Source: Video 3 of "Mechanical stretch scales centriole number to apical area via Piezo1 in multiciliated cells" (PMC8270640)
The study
The authors use the embryonic epidermis of the frog Xenopus to ask how multiciliated cells (MCCs) set their number of centrioles, and how this relates to the area of the cell's apical (outward-facing) surface and to mechanical forces in the tissue. MCCs arise in a deeper layer, insert between cells of the outer epithelial layer and then form an apical surface there. Forces on that surface may come from the MCC itself or from neighbouring cells.

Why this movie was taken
It follows a single MCC live in the outer epithelium during the period of apical surface development. The cell is labelled with membrane-RFP, which marks cell membranes and so outlines cells; it is displayed in magenta on black. Single panel, one channel; centrioles are not labelled. The caption names no genetic or drug treatment. The species is probably X. tropicalis, but this is not stated for the movie. Frame interval, total duration and scale are not given, and no clock or scale bar is visible in the frames supplied.

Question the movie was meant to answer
How do the size and outline of the MCC's apical surface behave over time, relative to its neighbours?

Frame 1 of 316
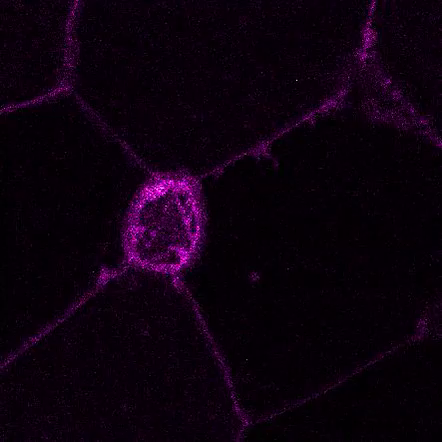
The multiciliated cell (MCC) has already inserted into the outer epithelium and holds a small apical surface among much larger neighbours, probably goblet cells. It sits where four of their boundaries converge, fitting earlier work in which MCCs rise from the deeper layer and emerge at vertices between outer cells. There, an MCC enlarges its apical surface with an actin network that pushes outward, while junctions let neighbours pull on or resist it. The enlarged surface must hold many centrioles, each templating a motile cilium that helps drive fluid over the embryo.

Membrane-RFP outlines the cells, so the movie can test whether this surface grows steadily or fluctuates, and whether its outline changes with the neighbours' boundaries. It cannot report centriole number or measure force directly.

For now, the MCC has a compact, slightly elongated oval outline, bulging between its contacts, as expected if outward pushing or cortical tension shapes it; one frame cannot separate these. Its broad, bright rim probably combines sloping side walls with membrane near the surface, and the patches inside may be folds or vesicles. The neighbours' boundaries are thinner and fairly straight, perhaps because they are under tension. The small surface suggests that expansion is at an early stage.

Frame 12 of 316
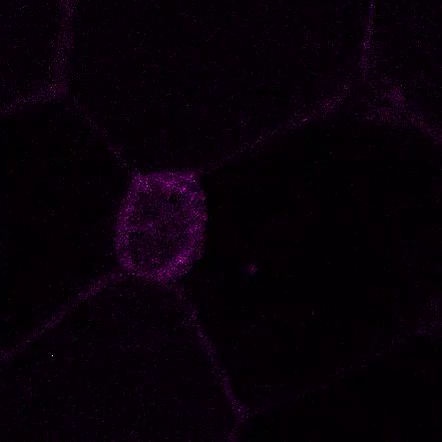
The MCC is enlarging its apical surface, becoming about a fifth longer and a tenth wider, while its outline turns less oval and more angular. Its contact with the neighbour at one end has lengthened and straightened, with clearer corners where two neighbour boundaries meet it, while the opposite end still bulges outward. This build-up is gradual, with no sudden jump. Outward pushing by the MCC's actin network could lengthen the contact, and neighbours pulling through those junctions could sharpen the corners; probably both act, but the outline alone cannot separate them.

The exact gain remains uncertain: membrane-RFP dims and blurs in the neighbours too, which points to focus drift or bleaching rather than membrane loss from the MCC, and blur would inflate its apparent size. The patches inside change position and shape, consistent with mobile vesicles or shifting folds. The four neighbour contacts persist, so the MCC is reshaping within the same cell arrangement.

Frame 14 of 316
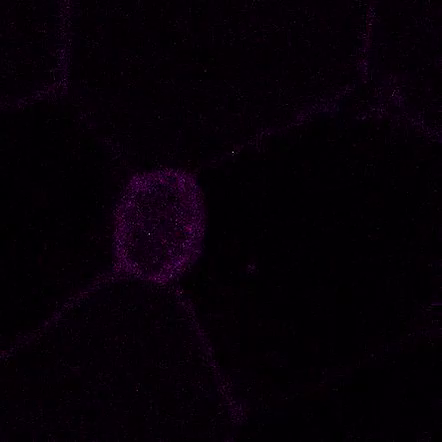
The MCC shows no clear net expansion here: its width and length stay about the same, while the straight contact noted earlier bows outward again and its two corners soften. If real, the MCC's outward push or cortical tension has briefly outweighed the pull of neighbours at those corners, as a surface under competing forces might do.

A change of focal level is at least as likely, because membrane-RFP dims in every cell and the neighbour boundary reaching one softened corner almost disappears. The MCC's rim fades faster than the membrane signal across its middle, as expected if the optical section is rising above the junctions toward the apical membrane, so the softened corners may only be blur. The corner changes therefore should not be read as lasting. The neighbours keep their arrangement, with no sign of contact loss or MCC withdrawal.

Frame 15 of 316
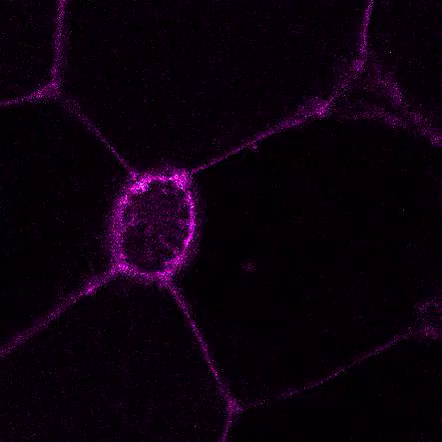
The MCC probably did not change much in this single step. Membrane-RFP returns at once in every cell, including neighbour boundaries that had vanished, so the focal plane has most likely been reset down to the junctions. At this level, the MCC's junctional outline is a thin, bright line, slightly smaller than the diffuse ring before it, with a fainter halo outside, probably from side walls that slope under the neighbours, as expected of a cell still opening its surface. It is still nearly a fifth longer and a tenth wider than in the similarly sharp first view, so the enlargement I described at frame 12 was largely real expansion.

All four neighbour boundaries meet the MCC at distinct corners, while its long sides bow outward between them. That fits outward pressure or cortical tension in the MCC combined with pull along the neighbours' junctions. The extra membrane signal at the corners probably reflects several membranes converging, and is not itself a measure of tension.

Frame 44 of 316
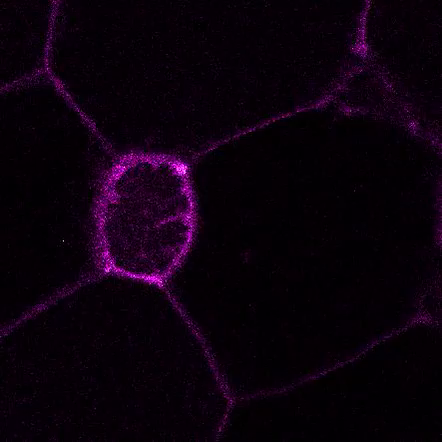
The MCC keeps expanding its apical surface, becoming roughly a fifth wider and a sixth to a fifth longer, so its area grows by nearly half. Most of the gain comes in the first half of the interval, with slower growth after. Focus varied, but the gain persists once the junctions sharpen again, and the four corners have moved apart, so this continues the enlargement that began before frame 15.

All four contacts lengthen, especially the one at the far end from the straight contact, while the neighbour boundaries followed to their next vertices shorten slightly. The MCC therefore seems to take surface from its neighbours without exchanging them. Outward pushing by its actin network would explain growth on all sides, though neighbour pulling could contribute.

Fine membrane strands reach inward from the side walls and change over time. They are probably short-lived folds, possibly spare membrane for the growing surface, but membrane-RFP cannot show whether they are used.

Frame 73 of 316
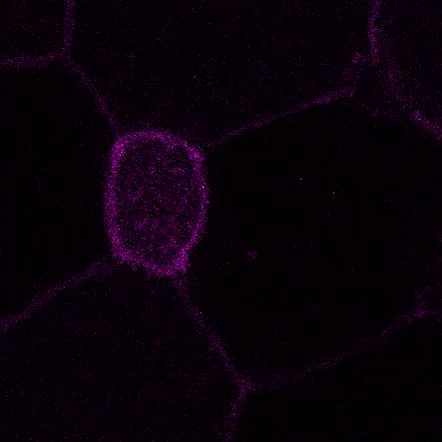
The MCC's expansion slows and then stops. Its apical surface gains about another tenth in area until near the middle of the interval, mostly by lengthening, and then holds that size, with only small changes between focus levels. The quick spreading earlier has therefore given way to a plateau, with no clear recoil, so the new surface is probably stabilised by its actin network and junctions. Outward push and the neighbours' resistance may be close to balance, though a pause in actin assembly would look the same.

The gain falls mainly at the two ends: both end contacts lengthen a little, and two of the neighbour boundaries leading away from the MCC shorten. All four neighbours keep their contacts.

The inward strands are gone within the first third of the interval, supporting short-lived folds. Faint specks later scatter across the surface, possibly vesicles or small apical folds entering the section. Their loss without a matching burst of growth gives no support to their being a membrane reserve. Membrane-RFP dims in all cells, so this is not membrane loss from the MCC.

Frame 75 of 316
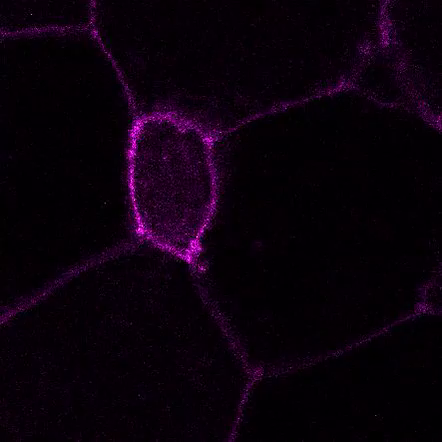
The epithelium around the MCC is deforming, and the MCC's apical surface becomes clearly narrower and loses some area with it. The neighbours' vertices do not shift together: those on one side of the MCC move toward it and carry it along, while those beyond the neighbour on the opposite side barely move. That neighbour and the one across the top end contact are therefore squeezed, by about a tenth for the latter. Contraction in these cells or in the MCC itself, pushing from surrounding tissue or a slight tilt of the embryo could each do this.

Membrane-RFP sharpens as the junctions return to focus, so part of the roughly 14% narrowing reflects focal level. Yet the MCC narrows by a further 8–9% while the junctions stay sharp, with only 1–2% more length, so the surface loses about 5% of its area in that step and is not just reshaped. The top end contact dents inward, and membrane gathers at the opposite end's sharper corner with a bead just outside. These may be folds in membrane slackened by the shrinkage, or several membranes meeting. All four neighbour contacts remain, with no sign of renewed expansion.

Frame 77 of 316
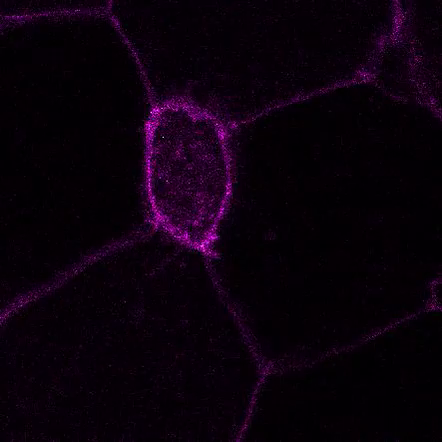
The MCC is being carried along by tissue movement rather than expanding. All its corners and the neighbours' vertices shift in the same direction, and its length and width change by no more than a few percent. The shift is not quite uniform: cells beyond the top end move further than those beyond the opposite end, and the neighbour boundaries at both ends lengthen by about 4%. The squeeze across the top end therefore eases slightly without the MCC widening again, which suggests that the surroundings can deform with little effect on its surface area over this short time.

The bead beside the sharp corner becomes a short spur, and a second bead appears where another neighbour boundary meets the MCC. Faint strands also grow outward from both end contacts, and membrane specks return inside. The specks return as the rim dims relative to the middle of the cell, so the section has probably risen toward the apical membrane, and the strands are probably thin protrusions or folds near the surface. All four neighbour contacts hold.

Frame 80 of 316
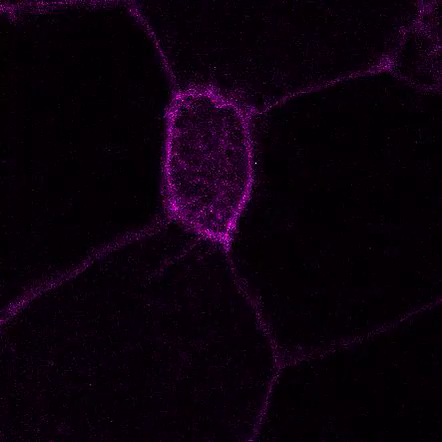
The epithelium keeps carrying the MCC along, in the same direction and at a fairly even pace. The MCC may enlarge slightly, by a few percent in length and width. The neighbours' outer vertices beyond the two ends separate by only about 1%, so whole-tissue stretch explains little of this. Still, the gain is close to measurement error with such a broad rim, and I would not call it renewed expansion.

The spur beside the sharp corner disappears as a side projection within one frame, leaving a short stalk in line with the neighbour boundary. This fits a mobile fold or side-wall protrusion, perhaps drawn into line by junctional pull. The end contact beside it becomes a little squarer, while the opposite one stays uneven, with a small inward kink, so it is probably not taut. The faint strand at the sharp end lengthens across the neighbour while the junctions dim slightly, as a thin protrusion near the surface would, though membrane-RFP cannot show what fills it. All four neighbour contacts hold.

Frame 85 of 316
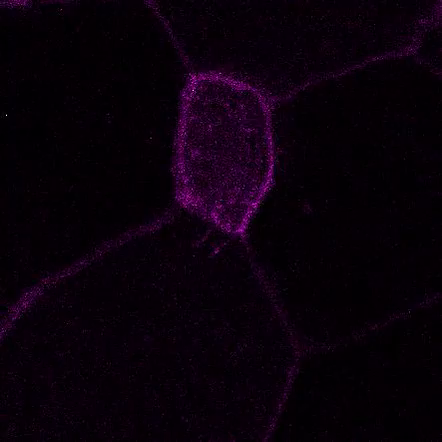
The MCC appears to resume slow expansion while the tissue carries it along. Its apical surface becomes about 10% wider and 6% longer in small, mostly one-way steps, whereas the neighbours' outer vertices beyond the two ends keep almost the same spacing. At the same time, the inward kink in the top end contact shrinks and then smooths into an outward curve, as expected if slack membrane is taken up while the surface opens. The MCC's actin network could be pushing outward again, but neighbours could also be pulling, because some outer vertices move farther than the MCC. Membrane-RFP dims everywhere and the rim stays broad, so blur from a section drifting above the junctions may account for part of the gain.

The long strand over the neighbour first extends further, then shortens abruptly near the end, while a second, short strand beside the sharp corner lasts. Both stay bright while the neighbour boundaries dim, which places them at or above the junctions and fits thin protrusions that extend and retract. All four neighbour contacts hold.

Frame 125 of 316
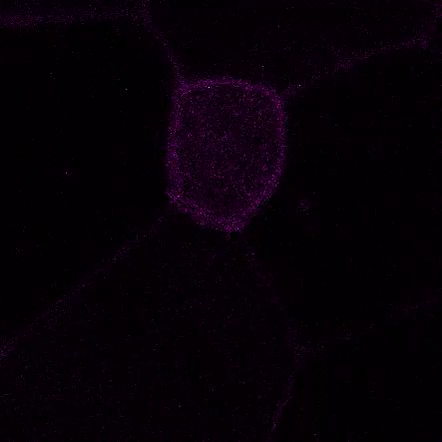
The MCC briefly contracts and then expands again. Early on, its length falls by about an eighth and its area by a fifth, as the sharp end moves back toward a nearly stationary top contact. This starts while focus is still drifting one way, before the junctions sharpen, so focus alone does not explain it, and the dented top contact then fits slackened membrane. The neighbour boundary beyond the tip does not shorten; its far vertex follows the tip. That favours the MCC contracting and drawing neighbours along over end-on squeezing, though uneven tissue movement is possible. In other Xenopus MCCs, experimentally triggered calcium bursts cause brief apical contraction, then re-expansion (PMC11942550); calcium is not reported here.

The MCC then recovers within a similar time and keeps growing. Between sharp views its area rises by about a quarter, then more slowly by roughly another tenth, mainly by widening, and the dent smooths. Outward push from its actin network would explain this, though neighbours may pull too. The strands over the neighbour lengthen during the contraction, then retract to a stub, fitting transient protrusions. All four neighbour contacts appear to hold.

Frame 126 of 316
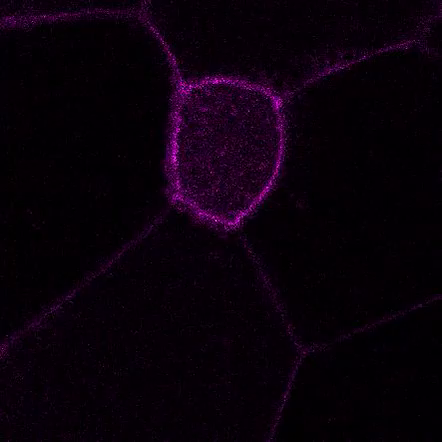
The MCC probably did not change in this single step. Membrane-RFP returns in every cell at once while the neighbours' vertices barely move, so focus has most likely been reset to the junctions, as at frame 15. The sharper outline is only a few percent shorter and narrower than the blurred one, so most of the expansion I described at frame 125 holds at junctional level. The top contact is smoothly bowed outward here too, so the loss of its dent was real.

A fainter halo lies outside the junctions along one long side and the sharp end, but hardly along the opposite long side. The MCC's walls therefore probably slope under some neighbours and stand nearly upright against another. The upright side bulges while the other is almost straight, suggesting that push and resistance differ between contacts, though the outline cannot measure either. All four neighbour boundaries are visible again, confirming an unchanged cell arrangement.

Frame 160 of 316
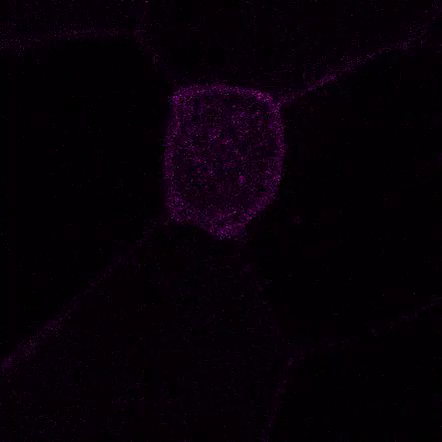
The MCC's expansion has slowed to a second near-plateau. Its apical surface widens by about 5% early, visible when the junctions are sharp, then holds that width; its length barely changes. Unlike the first plateau, which ended in narrowing and a brief contraction, this one shows no lasting recoil, so the new surface has probably been stabilised.

The MCC's shape still changes: the top contact flattens from a dome and its corners become squarer, while the straighter long contact lengthens by several percent. The neighbour boundary at that contact's top end shortens progressively by about a fifth, as its far vertex moves toward the MCC, much more than the MCC's small growth requires. Neighbour contraction or compression of surrounding tissue therefore probably contributes, and could flatten the top contact by pressing against it.

The faint patchiness across the surface probably comes from small apical folds or vesicles. Membrane-RFP dims in all cells, so the apparent dent in the bottom contact at the end is uncertain. No neighbour exchange is visible.

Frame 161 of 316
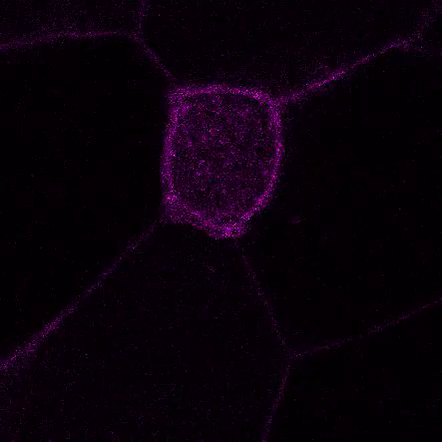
The MCC probably did not change in this single step. Membrane-RFP strengthens in every cell while the neighbours' vertices stay almost still, so focus has most likely returned close to the junctions, as at frames 15 and 126. The MCC's outer width and length are nearly the same as in the blurred view, so the plateau I described at frame 160 holds. The boundary leading away from the top end of its straighter side is clear again and still short, and the top contact is still flattened, supporting real local deformation there.

The bottom contact, which I left uncertain, does look uneven: a bright inner line cuts across the corner at the end of the straighter side, with fainter membrane filling the space outside it, and the tip appears doubled. Side walls sloping beneath the neighbours, or slack membrane folded there, could each explain this. All four neighbour boundaries reappear, confirming that no neighbour has been exchanged.

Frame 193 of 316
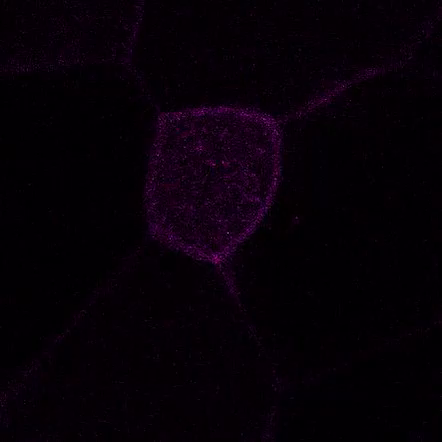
The MCC mainly changes shape, then probably starts to widen again. Its width at the next sharp view, about halfway through, matches that at frame 161, so the plateau lasted until then. The surface then becomes about 5–10% wider with little change in length, but the final view is dim and blurred, which may inflate this.

The bottom contact loses its double line and straightens between two clear corners, turning the rounded end into a point. Membrane that was folded or slack there has probably been drawn taut, by MCC widening, neighbour pull or both. From that point a thick membrane stalk forms along the neighbour boundary and persists, perhaps a side-wall protrusion like the earlier spur.

Tissue drift resumes late, and the outer vertices beyond the two ends keep nearly the same spacing, so end-to-end stretch does not explain the widening. The short boundary at the top of the straighter side stops shortening, suggesting that local compression has paused. All four neighbours remain.

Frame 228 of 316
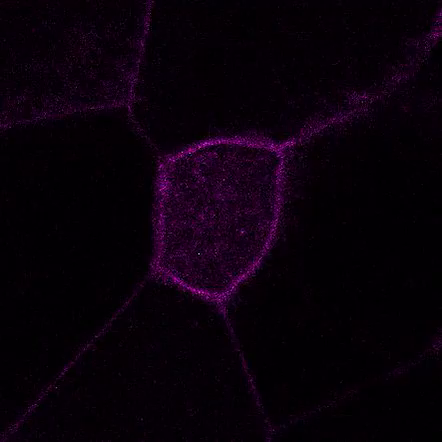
The MCC holds the width it had gained and mainly reshapes its corners as the tissue carries it toward its sharp end, pausing midway. Membrane-RFP sharpens midway with the cell about as wide as before, so the widening I called probable at frame 193 was mostly real. The surface later becomes perhaps 5% longer, but this is small and could partly reflect focus.

The corner at the top of the straighter side changes most: an inner line briefly cuts across it, then the corner drops back. The top contact domes, and the straighter side shortens by several percent. Slack membrane folding there could produce this, as could local cortical tension exceeding the pull along that neighbour's boundary. Meanwhile, the corner at the other end of the top contact sharpens and the pointed tip blunts, so the balance of forces probably varies from corner to corner.

The outer vertices beyond the two ends keep their spacing, giving no sign of whole-tissue stretch. Beads at the corners and a ring-like spot inside are transient, consistent with folds or vesicles. All four neighbours remain.

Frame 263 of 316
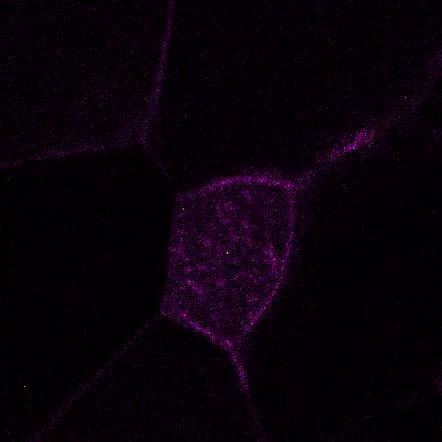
The MCC lengthens by another 5% or so early, then holds that size while the epithelium carries it toward its sharp end. The length persists as membrane-RFP fades and recovers, making the small gain I doubted at frame 228 more credible. Its mid-width barely changes, and the bottom contact lengthens most, by about a tenth, so the cell extends and skews rather than spreading evenly.

Its pointed tip travels farther than the top end, perhaps through neighbour pull or local outward push. The outer vertex beyond the tip leaves view, so tissue stretch cannot be excluded. The tip sharpens again and its membrane stalk re-forms, supporting a recurring side-wall fold or protrusion.

Short strands and specks now fill the MCC's surface while its straighter side fades, as expected if the section grazes the apical membrane there. They are probably folds, microvilli or vesicles. A bright patch develops along a neighbour boundary, perhaps folded or overlapping walls. No neighbour exchange is visible.

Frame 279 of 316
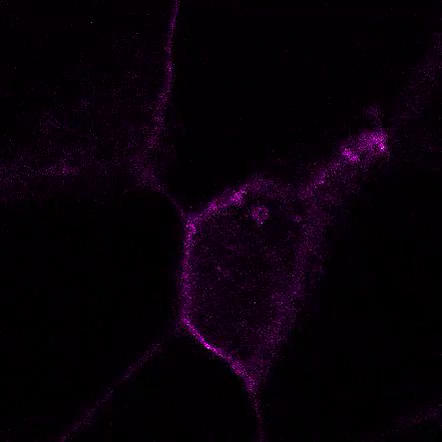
The MCC probably keeps its apical surface nearly constant while the epithelium carries it slowly toward its sharp end and curved side. Its width and side lengths barely alter until a sudden deepening of focus near the end. The apparent 15–20% lengthening then, and the shorter straighter side, arise within that step, so I would not call them growth or contraction.

Before it, the strands on the surface shift and change shape, some keeping recognisable positions for several frames. They vanish once the section passes below, placing them at the apical membrane as folds, microvilli or perhaps young cilia. A ring beneath the top contact is probably a large vesicle in the cytoplasm.

The straighter side is now thin and sharp while the opposite one becomes a broad band, so the walls are cut at different depths or slopes. The patch along the neighbour boundary dims, then looks larger at this depth, suggesting folded lateral membrane or, less certainly, another cell rising there. No neighbour exchange is visible.

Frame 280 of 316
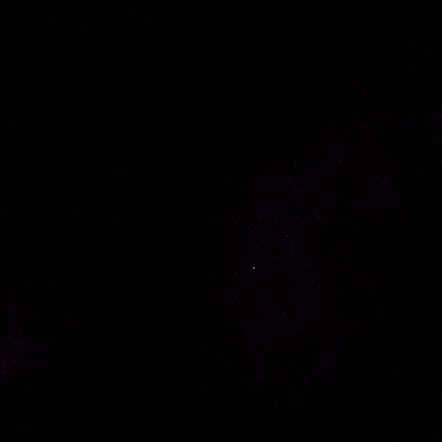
The MCC cannot be shown to have changed in this single step, because membrane-RFP falls almost to nothing in every cell at once. Such a uniform loss is too sudden for cells to remove their membranes and too abrupt for bleaching, so the optical section has most likely left the junctional level altogether.

The little signal that remains is a diffuse glow, strongest over the MCC and reaching along the neighbour boundary that carried the bright patch, with no rim, corners or large vesicle to follow. It probably comes from membrane above or below the section, but its direction is unclear: further deepening would continue the last shift, while a jump above the apical surface would look similar. A faint membrane signal near the edge of the field, away from any boundary seen before, suggests a structure at another depth, perhaps a different cell. Area, shape and neighbour contacts cannot be judged here, so the near-constant surface I described at frame 279 is neither supported nor weakened.

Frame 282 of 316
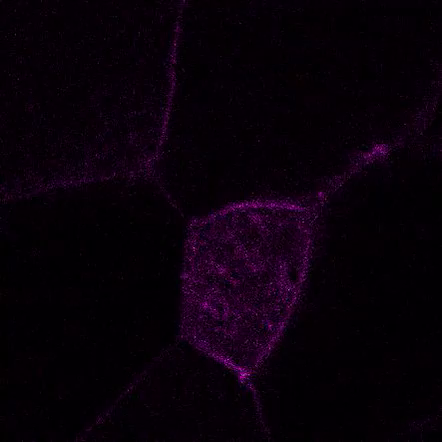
The MCC is still in place with its apical surface open, and all four neighbour boundaries meet its outline again. Membrane-RFP had disappeared completely for one further frame, then returned in every cell together, so the blank views were an optical loss and not withdrawal or neighbour exchange. Because the focal level has changed again, the outline gives no evidence of growth or contraction across this gap.

The section now grazes the MCC's apical membrane: short strands and specks fill the surface while its straighter side is only a soft edge. Their return with this level supports apical folds, microvilli or perhaps young cilia, while the large ring is no longer visible, as expected of a deeper vesicle. A small dark gap beside the curved side may be a vesicle or pit.

The tip keeps its membrane-rich stalk. The patch along the neighbour boundary remains, here compact, favouring folded lateral membrane over a second emerging cell. The membrane at the field's edge in the blank view has gone, supporting a structure at another depth.

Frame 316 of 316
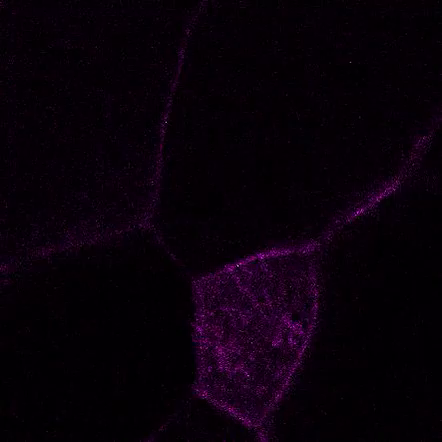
The MCC holds its apical surface area nearly constant while the epithelium carries it steadily toward its sharp end. The corner between its top contact and curved side lags behind the others, so the top contact tilts and flattens and the curved side lengthens slightly, while mid-width stays the same. This skewing persists at junctional level, suggesting uneven neighbour pull or tissue shear rather than renewed outward push. The short boundary at the top of the straighter side lengthens late, perhaps by a fifth, as the MCC moves away from its far vertex.

Long strands stand out whenever the junctions dim and fade when they sharpen, so they lie at or above the apical membrane. Some reach past the straighter side, which makes protrusions, probably young cilia or long microvilli, likelier than folds; a cilia marker would be needed to tell. The patch along the neighbour boundary spreads into a line, favouring sloping or folded walls over an emerging cell.

Across the movie, the MCC's apical area grows roughly threefold, with slowing growth interrupted by a loss of area at frames 73–77 and a brief contraction at frames 86–92, and with no visible neighbour exchange.

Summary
In *Xenopus* epidermis, MCCs insert between outer cells and then enlarge an apical surface that will hold many centrioles. Earlier work shows that the MCC's actin network pushes outward, while neighbours can pull or resist through shared junctions. Here the MCC begins as a small oval among four neighbours (frame 1). It expands from the start, nearly doubling its area by frame 44, and reaches a first plateau by about frame 57. As the tissue shifts, it narrows and loses area (frames 73–77), enlarges again, then briefly contracts (frames 86–92) and recovers by about frame 102. It keeps growing to frame 126, nearly pauses until about frame 176, and gains a little more by frame 228. Area is nearly constant from about frame 249 to 316. Overall, its apical area increases roughly threefold, with some error from changing focus and the broad early rim. The oval becomes an angular, pointed polygon (frames 228, 316) as the epithelium carries it along. No neighbour exchange is visible. The brief blank views (frames 280–281) were optical.

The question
The movie answers the question partly. The MCC's surface clearly enlarges while much larger neighbours surround it, and frames 1, 15, 44, 126 and 228 show this best. Growth is uneven: it slows with time and is interrupted by shrinkage, so the surface fluctuates as well as grows. Repeated refocusing makes other short fluctuations unreliable. The outline changes from oval to angular, with corners where neighbour boundaries meet it, so shape and neighbour contacts are linked. Growth on all sides fits outward pushing, whereas sharp corners and straight sides fit neighbour pulling, but membrane-RFP cannot separate them. Several neighbours extend out of view, so their areas cannot be followed fully. The movie says nothing about centriole number, and one cell cannot show what is typical.

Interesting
1. The MCC shortens by about an eighth and loses about a fifth of its area around frames 86–92, then re-expands. The neighbour boundary beyond its tip does not shorten, which favours contraction by the MCC itself. Triggered calcium bursts cause such contractions in other Xenopus MCCs (PMC11942550). The shrinkage is fairly certain, its cause is not, because the tissue also moves. Imaging calcium and myosin with the outline, in three dimensions, would test it.

2. The neighbour boundary leading from the top of the straighter side shortens to roughly half its starting length by about frames 161–176, stalls, and lengthens slightly at the end. The MCC may have come near contact with a fifth neighbour without reaching it. The shortening is fairly certain, its cause is not. A myosin reporter, and laser cuts of that boundary, would test for active contraction.

3. Strands fill the surface from about frames 234–249 and lie at or above the apical membrane. They could be young cilia, microvilli or the microridge-like actin structures known on these cells (PMC11942550), forming as expansion levels off. Earlier, thin strands extend over a neighbour and retract (about frames 76–102). I am moderately sure that both are surface protrusions, but unsure of their type. Live cilia and actin markers would distinguish them.

